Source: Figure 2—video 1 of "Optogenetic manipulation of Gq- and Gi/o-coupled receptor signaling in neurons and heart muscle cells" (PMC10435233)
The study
The authors express light-sensitive proteins in chosen cells of living zebrafish larvae (hindbrain reticulospinal V2a neurons, which are involved in locomotion, or heart muscle cells), shine light on those cells and record what the animal or organ does.

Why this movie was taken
It shows the comparison tool, ChRWR, a channelrhodopsin (light-gated ion channel), fused to EGFP and expressed in the V2a neurons. The larva is 3 days old, Tg(vsx2:GAL4FF);Tg(UAS-hsp70l:ChRWR-EGFP);Tg(UAS:RFP), embedded in agarose with its tail cut free. A small hindbrain area (0.30 × 0.34 mm) receives 470 nm light for 100 ms (0.4 mW/mm²); a blue circle marks when the light is on. Single panel, greyscale, filmed under infrared light from below (camera 67 frames per second); EGFP and RFP fluorescence are not displayed. The printed clock runs from -2.016 s to 4.733 s; zero is presumably light onset, though the paper does not say so. No scale bar.

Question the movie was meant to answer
Does the tail's behaviour change around the light pulse and, if so, when and for how long?

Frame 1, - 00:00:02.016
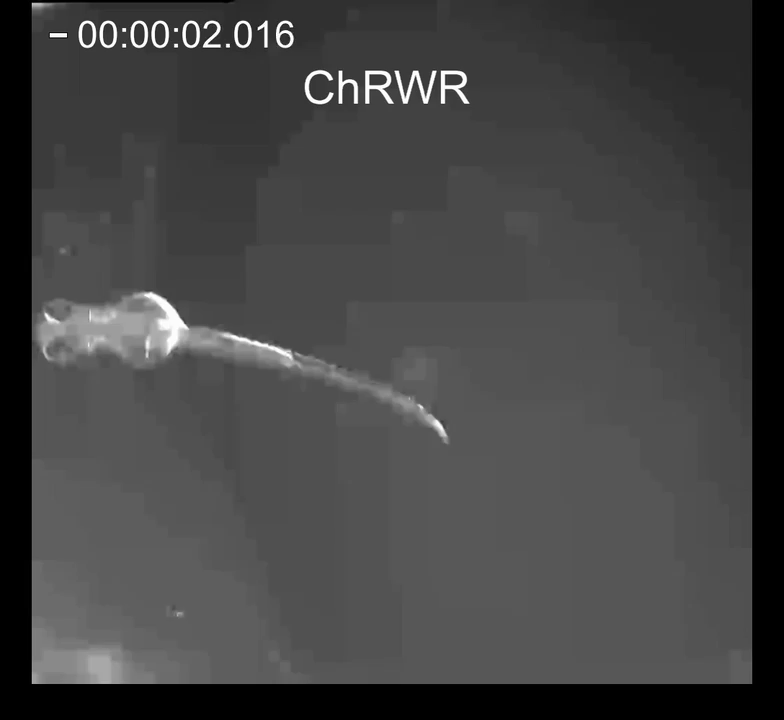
The larva's locomotor pathway begins in the hindbrain, where reticulospinal V2a neurons send axons down the spinal cord. From other work in zebrafish, these glutamatergic cells excite spinal motor neurons and interneurons. Spinal circuits, with inhibition crossing the midline, then make left and right trunk muscles contract alternately, so bends travel toward the tail fin. Here the vsx2 driver places ChRWR in the V2a cells. When blue light opens this channel, cations should flow in and depolarize the neurons within milliseconds, with no G-protein cascade in between, which makes it a fast benchmark for the receptor tools. The experiment asks whether exciting this small population is enough to start swimming, and how long swimming lasts after a 100 ms pulse.

The frame falls about 2 s before clock zero with no light marker, so the pathway is not being driven optically. Agarose holds the head and the broad anterior trunk, leaving the tail free to report motor output. The tail already rests off the body axis, curving to one side and most sharply near its tip. This could be a passive resting posture, uneven muscle tone or part of a spontaneous movement, and one frame cannot separate these. The neurons' activity itself is not visible, only the posture it helps produce.

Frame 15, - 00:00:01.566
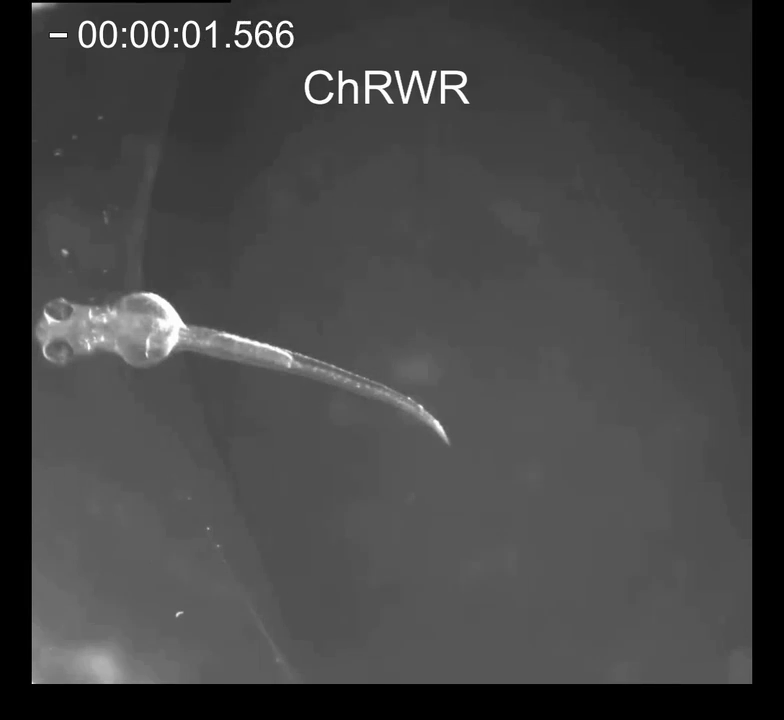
The locomotor circuit is producing no visible swimming. The larva holds the same gentle bend, sharpest near the tail tip, through about 0.45 s without light, and the apparent sharpening of the trunk and tail is video compression clearing rather than movement. From other work, larval zebrafish beat the tail at tens of cycles per second during a swim bout, so this interval would have held many left-right cycles had a bout been under way.

The steady posture weakens the earlier possibility of a spontaneous movement. It fits a passive resting curve or a slight, constant difference in muscle tone between the two sides, which the frames cannot separate. The V2a neurons are probably not driving the spinal circuits strongly enough to start a bout, though activity too weak to move the tail would go unseen. Expressing ChRWR has therefore not made the tail beat continuously in the dark, giving a quiet baseline for the coming pulse.

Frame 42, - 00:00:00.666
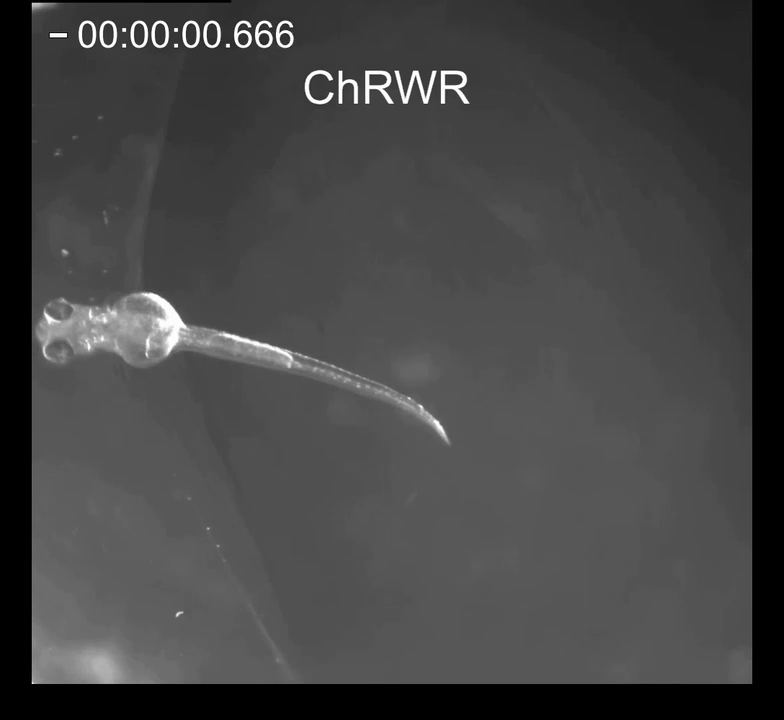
The locomotor system stays at rest: over another 0.9 s without the light marker, the tail keeps the same bend down to its tip, extending the quiet baseline to about 1.35 s. The trunk muscles are therefore producing no visible alternating contraction, and the V2a neurons are probably silent or firing too weakly to recruit the spinal circuits into a bout. The infrared light used for filming is not evoking swimming either, as expected, since channelrhodopsins absorb visible light and hardly respond at infrared wavelengths.

The unchanged curve further favours a passive posture or steady tone over an ongoing movement. From other work, larvae at 2-3 days swim in infrequent episodes that can last a few seconds, and the frequent short bouts of older larvae appear only at 4-5 days (PMC7029186). This silence is therefore normal and does not rule out a spontaneous bout later. Tight timing to the pulse will be needed to attribute any movement to ChRWR.

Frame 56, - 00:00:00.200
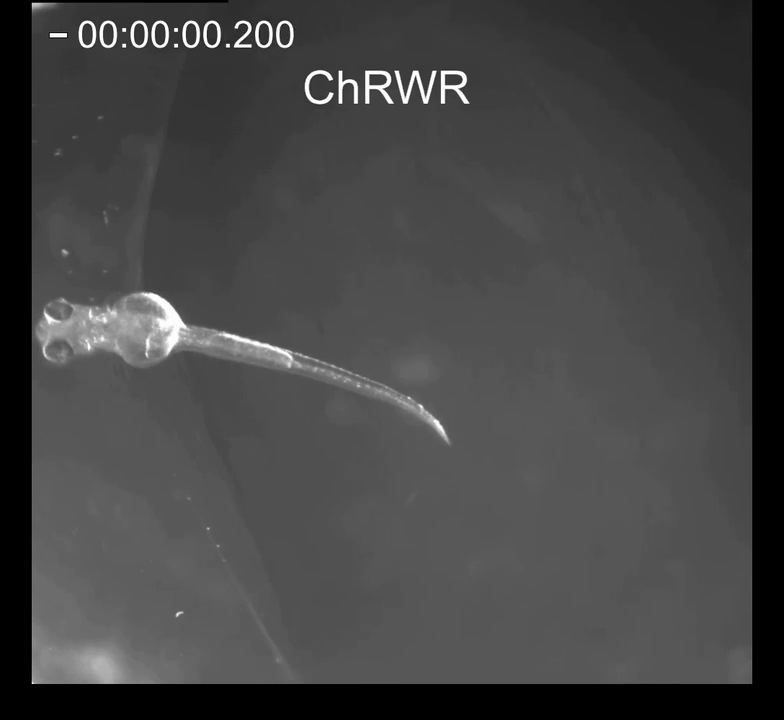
The locomotor circuit is still at rest 0.2 s before clock zero. The tail holds the same bend through a further 0.47 s without the light marker, so the quiet baseline now spans about 1.8 s. Neither the trunk muscles nor the tail tip shows any slow drift or small flick that might mark a bout building up, and the V2a neurons are probably still below the level needed to recruit the spinal circuits.

This matters for what follows: if the tail starts to beat soon after the light comes on, the movement will have begun from a still posture rather than continued a bout already in progress. A spontaneous bout that happened to coincide with the pulse would remain possible in a single trial, but the longer the preceding stillness, the less likely such a coincidence becomes.

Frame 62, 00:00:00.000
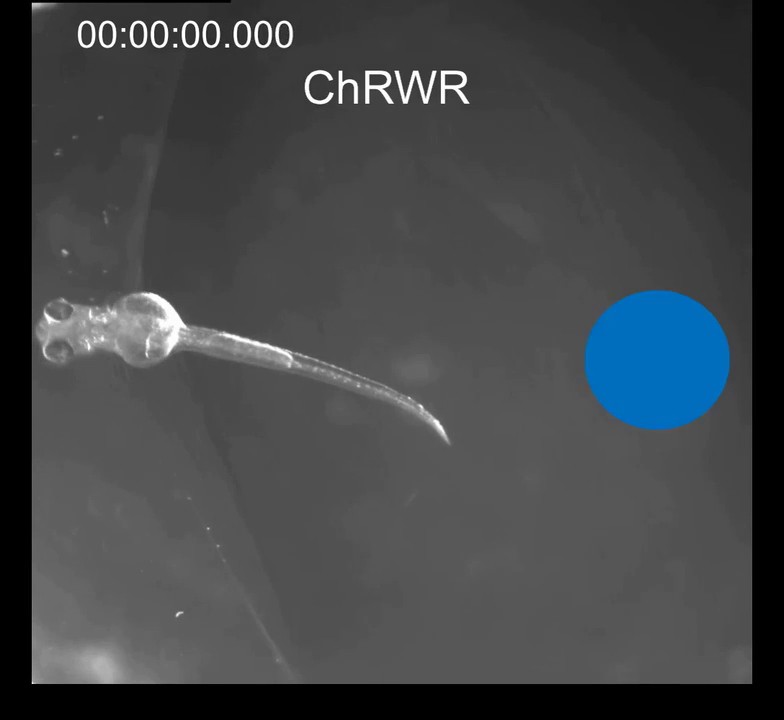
The V2a neurons are now receiving blue light, yet the locomotor circuit has produced no movement: the light marker first appears at clock zero, confirming that zero is light onset, while the tail keeps its resting bend from base to tip. The still baseline therefore runs for the full 2 s before the pulse, and no bout was under way when the light arrived.

Stillness in this first lit frame does not mean ChRWR has failed. The channels are probably opening and cations are starting to depolarize the V2a cells, but none of this is visible. Before the tail can bend, those cells must reach spike threshold, spikes must travel down the spinal cord, motor neurons must be recruited and muscle must build force. Together these steps probably take from about ten to several tens of milliseconds. The movie shows one frame per 33 ms, so onset can only be timed to about that precision.

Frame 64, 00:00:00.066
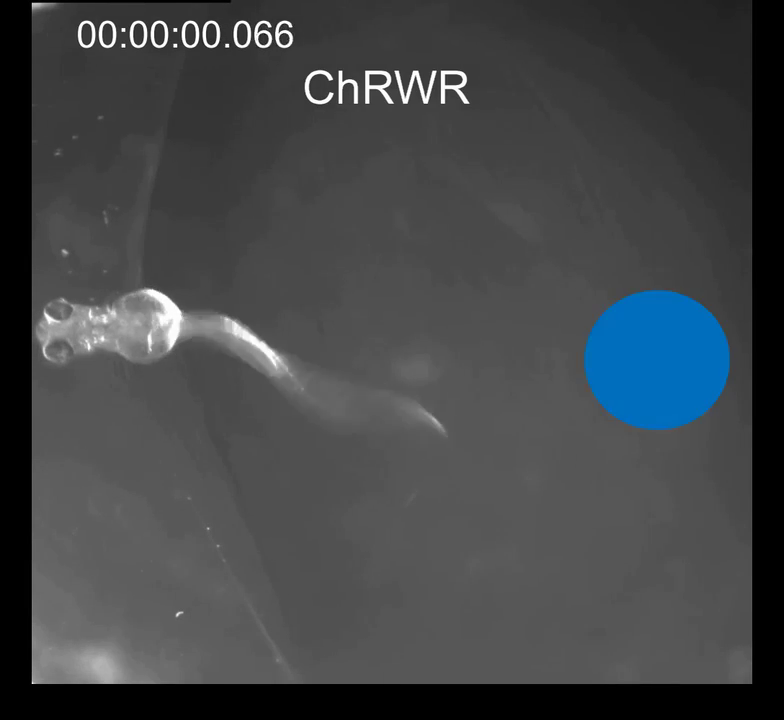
The larva starts a motor response while the light is still on: the trunk and tail keep their resting posture at 33 ms and are bending vigorously by 66 ms. This latency fits the expected chain, in which ChRWR probably depolarizes the V2a neurons to threshold and their descending spikes recruit spinal motor neurons, which then drive the trunk muscle. After 2 s of stillness, such tight timing makes a spontaneous bout unlikely. A visual startle is also less likely, since such responses in larvae are usually slower, but one trial cannot exclude it.

Muscle along the front of the free trunk has probably shortened on the side toward which the tail already curved, bending it sharply that way. The mid-tail curves oppositely and is smeared by fast motion, while the tip stays near its resting place. This S-shape suggests a bend spreading tailward, though water drag on a lagging tail could contribute. Left-right alternation, and thus swimming, is not yet shown.

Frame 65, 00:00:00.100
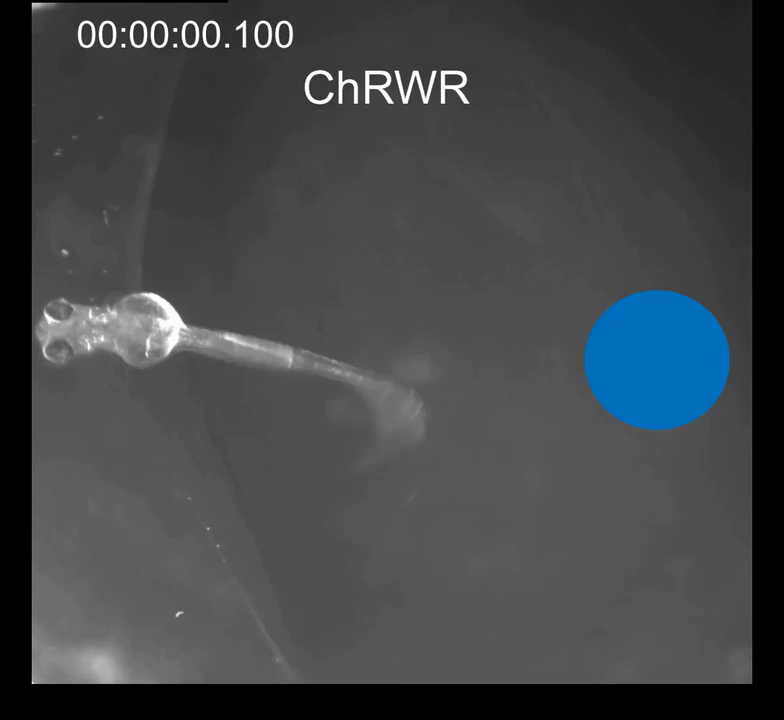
The spinal circuits have kept driving the trunk after the first bend, and the curvature now sits much farther back. Within 33 ms the front of the free trunk has almost straightened, while the end of the tail is curled sharply toward the side of the first trunk bend and smeared by fast motion. This supports the earlier suggestion of a bend spreading tailward, as when motor neurons activate muscle segments from front to back. Water drag and passive stiffness probably also shape the lagging tip.

Straightening of the trunk could mean that muscle on the opposite side has begun to contract, or that the first side relaxed and the body recoiled. Left-right alternation is therefore still unproven, and because larval tail beats can take about as long as one frame interval, a whole half-beat could have been missed. The light marker is still present at 100 ms, the nominal end of the pulse, so ChRWR is probably still depolarizing the V2a neurons, and whether movement outlasts the light remains open.

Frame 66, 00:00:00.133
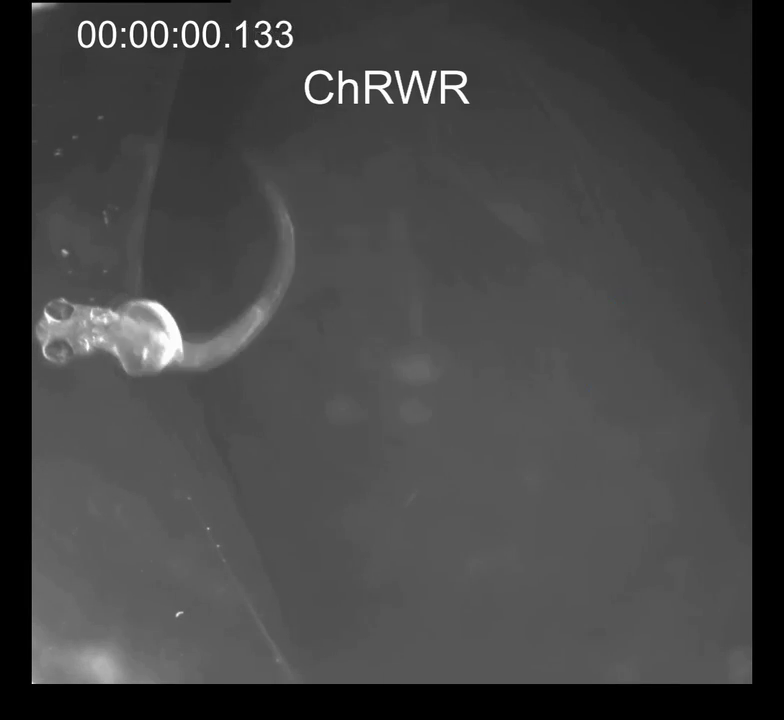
The spinal circuits have now driven muscle on the opposite side of the trunk. Within 33 ms the free tail has swung across the body axis from its earlier curl into one large bend, with the tip turned well past a right angle and pointing back toward the head. Passive recoil alone would hardly carry the tail this far beyond its resting line, so this resolves the earlier doubt: the two sides have contracted in turn. The curve runs the same way along the tail, suggesting that many muscle segments on that side shortened nearly together. The yolk region also shifts, probably from the reaction force.

The light marker is gone, so movement continues past the pulse. This does not yet show self-sustained swimming, because ChRWR closure, falling V2a depolarization and muscle force all lag the light by milliseconds to tens of milliseconds. Further alternating beats would point to continued circuit activity.

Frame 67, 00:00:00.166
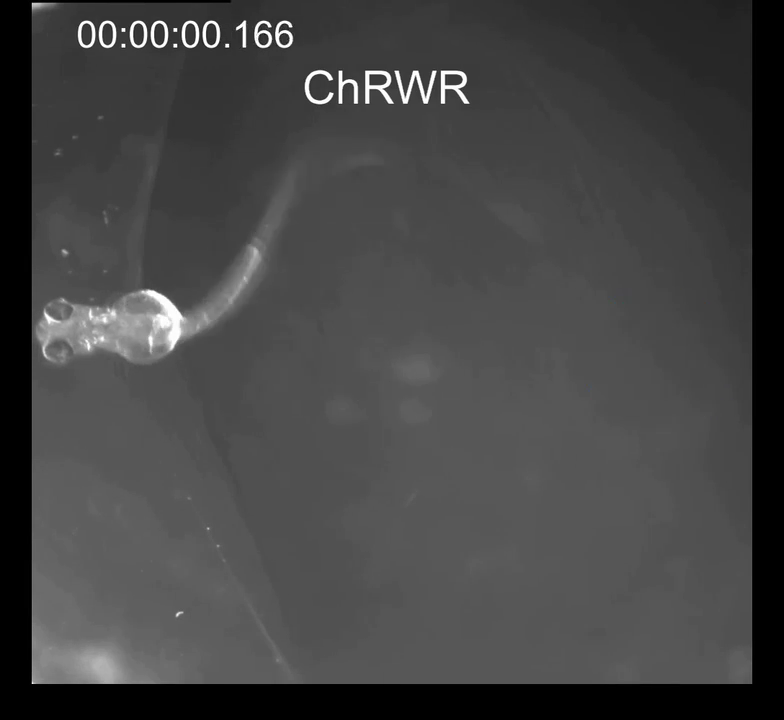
The spinal circuits are probably still driving the muscle in alternation. The front of the free trunk stays bent toward the side of the second bend, but within 33 ms the end of the tail has uncurled and now bends the opposite way, giving an S-shape. Smearing where the two curves meet shows that the tail is still moving fast.

Two curves of opposite sign fit the tailward travelling bends of swimming. Elastic recoil and water drag on a trailing tip could also help reverse the far curve. Because a beat may last about one frame interval, the front bend could be the same contraction persisting or a new one after an unseen return stroke. The yolk region has swung back too, consistent with changing reaction forces.

Movement now continues about 66 ms after the pulse's nominal end. This makes slow channel closure and residual muscle force a less complete explanation and favours ongoing circuit activity, but later beats are needed to establish it.

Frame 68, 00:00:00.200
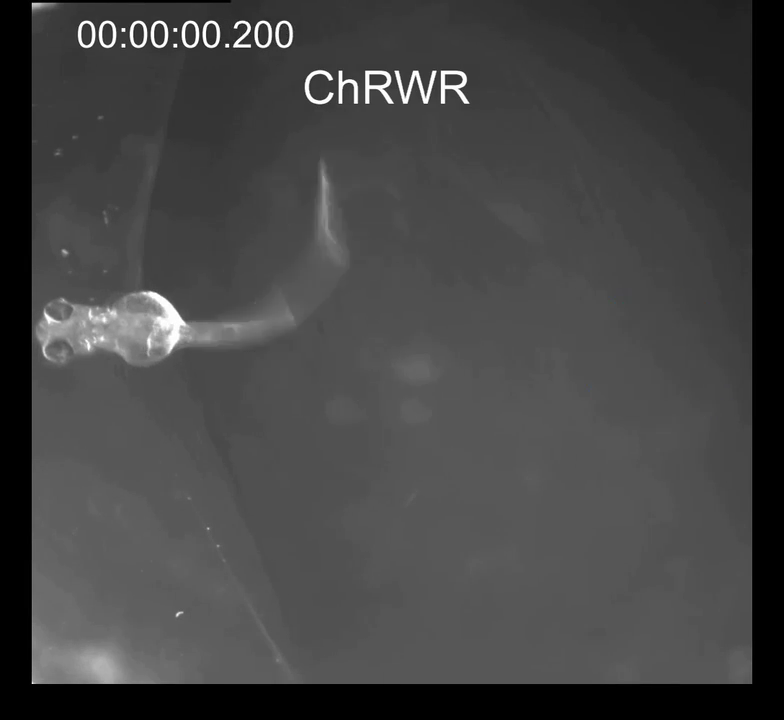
The spinal circuits are probably still sending bends down the tail, about 100 ms after the pulse nominally ended. In 33 ms the front of the free trunk has swung back almost to the body axis, while the far tail, which had curved the opposite way, now bends strongly toward the side of the second bend. Bending of that sign has thus moved from the front of the trunk to the rear, as expected if muscle segments contract in a head-to-tail sequence. The broad smear along the mid-tail shows it is still sweeping fast.

Straightening at the front could reflect contraction beginning on the other side, or relaxation and recoil. Drag on the trailing tail may exaggerate its curve, and a full cycle could have been missed.

Repeated reshaping this long after the light makes residual muscle force an unlikely sole cause. It favours continued spinal rhythm, though lingering V2a firing could still be supplying drive.

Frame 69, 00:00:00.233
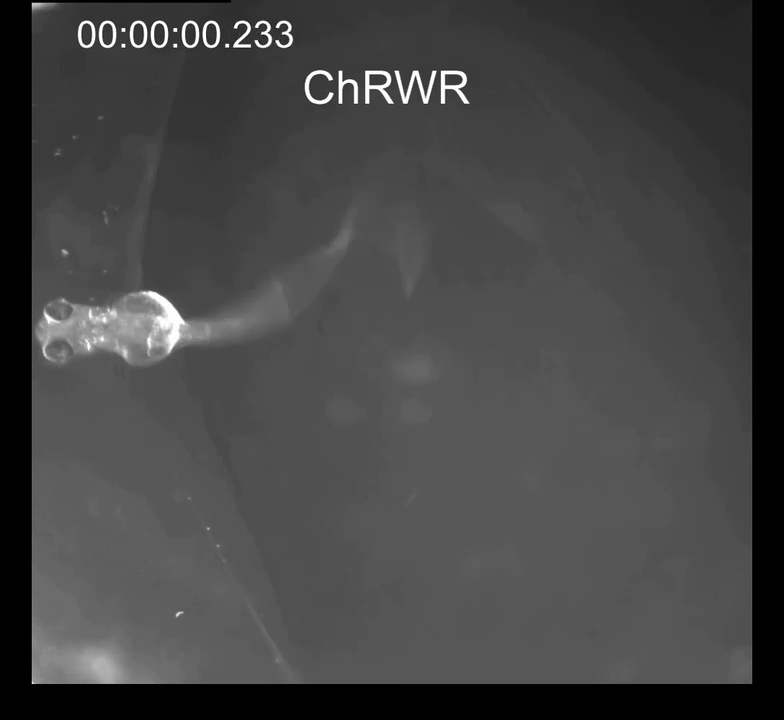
The spinal circuits are probably still driving alternating bends, now about 133 ms after the pulse nominally ended. In 33 ms the front of the free trunk has begun to bend again toward the side of the second bend. The rear tail, which pointed that way, now arches over so that its tip hooks toward the opposite side. The arch itself is almost erased by fast motion, but the tip beyond it can still be made out.

This S-shape resembles the one at 0.166 s, with a different posture between them. Such a return suggests a repeating rhythm, which recoil alone would not readily produce once the light is off. Sampling every 33 ms leaves the frequency uncertain: a steady beat near 15 Hz, or one near 45 Hz with cycles unseen, could give this sequence. Drag on the trailing tip may enlarge the hook. Continued V2a firing and rhythm sustained within the spinal cord remain indistinguishable from posture alone.

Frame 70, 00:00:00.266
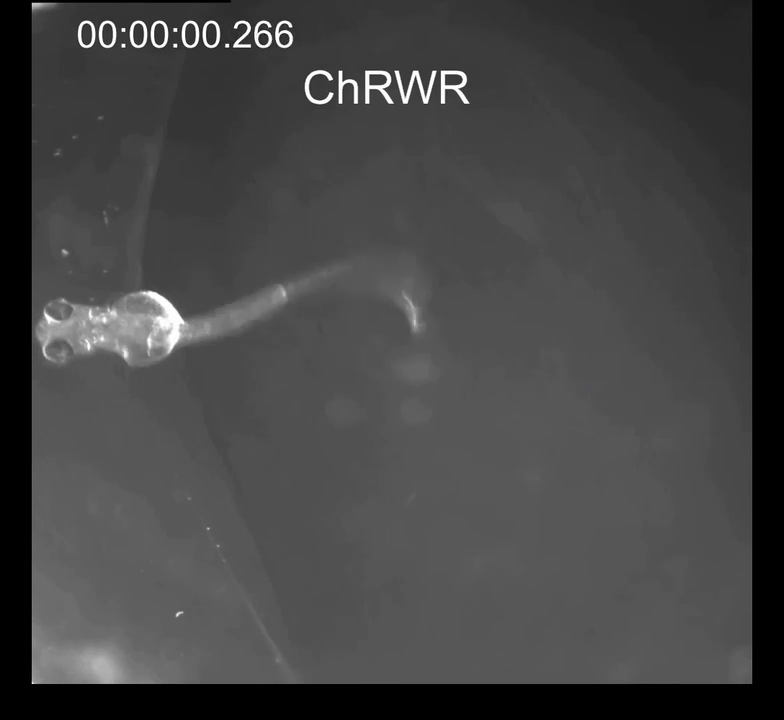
The motor response continues about 166 ms after the pulse nominally ended, and the spinal circuits are probably still driving muscle. In 33 ms the mid-tail, which had swung far toward the side of the second bend, returns partway to the body axis. The front of the free trunk stays tilted toward that side but is much straighter, while the rear tail still curves toward the side of the first bend.

Muscle on the first-bend side may be contracting again and drawing the mid-tail back, although relaxation on the second-bend side, with recoil and drag, could produce much the same change. The rear curve may be the previous one persisting or a new one after an unseen cycle.

Smearing is now mostly confined to the rear arch, with the trunk and tip clearer. The trunk may be near a turning point or the beat may be weakening; one frame cannot show that the bout is ending.

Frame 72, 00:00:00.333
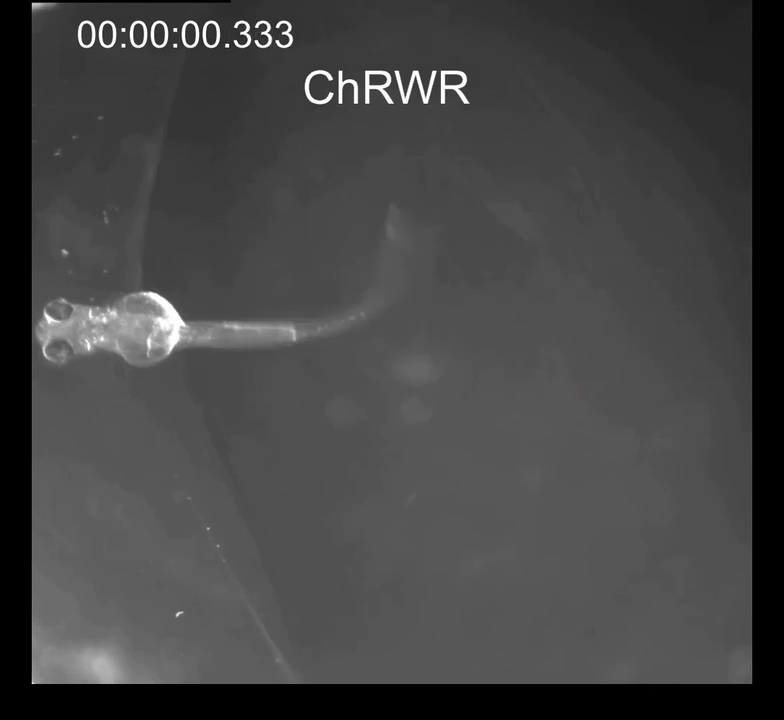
The spinal circuits are probably still passing bends tailward, about 233 ms after the pulse nominally ended, but the movement is shrinking. Over 67 ms the front of the free trunk swings from the side of the second bend back to the body axis and straightens. The rear tail at first stays hooked toward the first-bend side, then reverses and bends strongly toward the second-bend side. That order fits muscle segments activated from head to tail, although drag on the trailing tail could add to the delay.

The posture resembles that at 0.200 s, so the pattern has recurred, which strengthens the case for a maintained rhythm. The new bend is smaller, however: the tail reaches only about three quarters as far from the body axis as at 0.200 s, and the bend is confined to the rear. Tilts of the front trunk have also shrunk, from about 40 degrees at 0.166 s to about 15 degrees at 0.266 s. This supports the weakening suspected at 0.266 s, perhaps because descending drive is fading. The transition also seems slower than the similar one before 0.200 s, though unseen cycles could mislead. Channelrhodopsins of this type generally close within tens of milliseconds, so lingering channel current is an increasingly unlikely sole drive; persistent V2a firing remains possible.

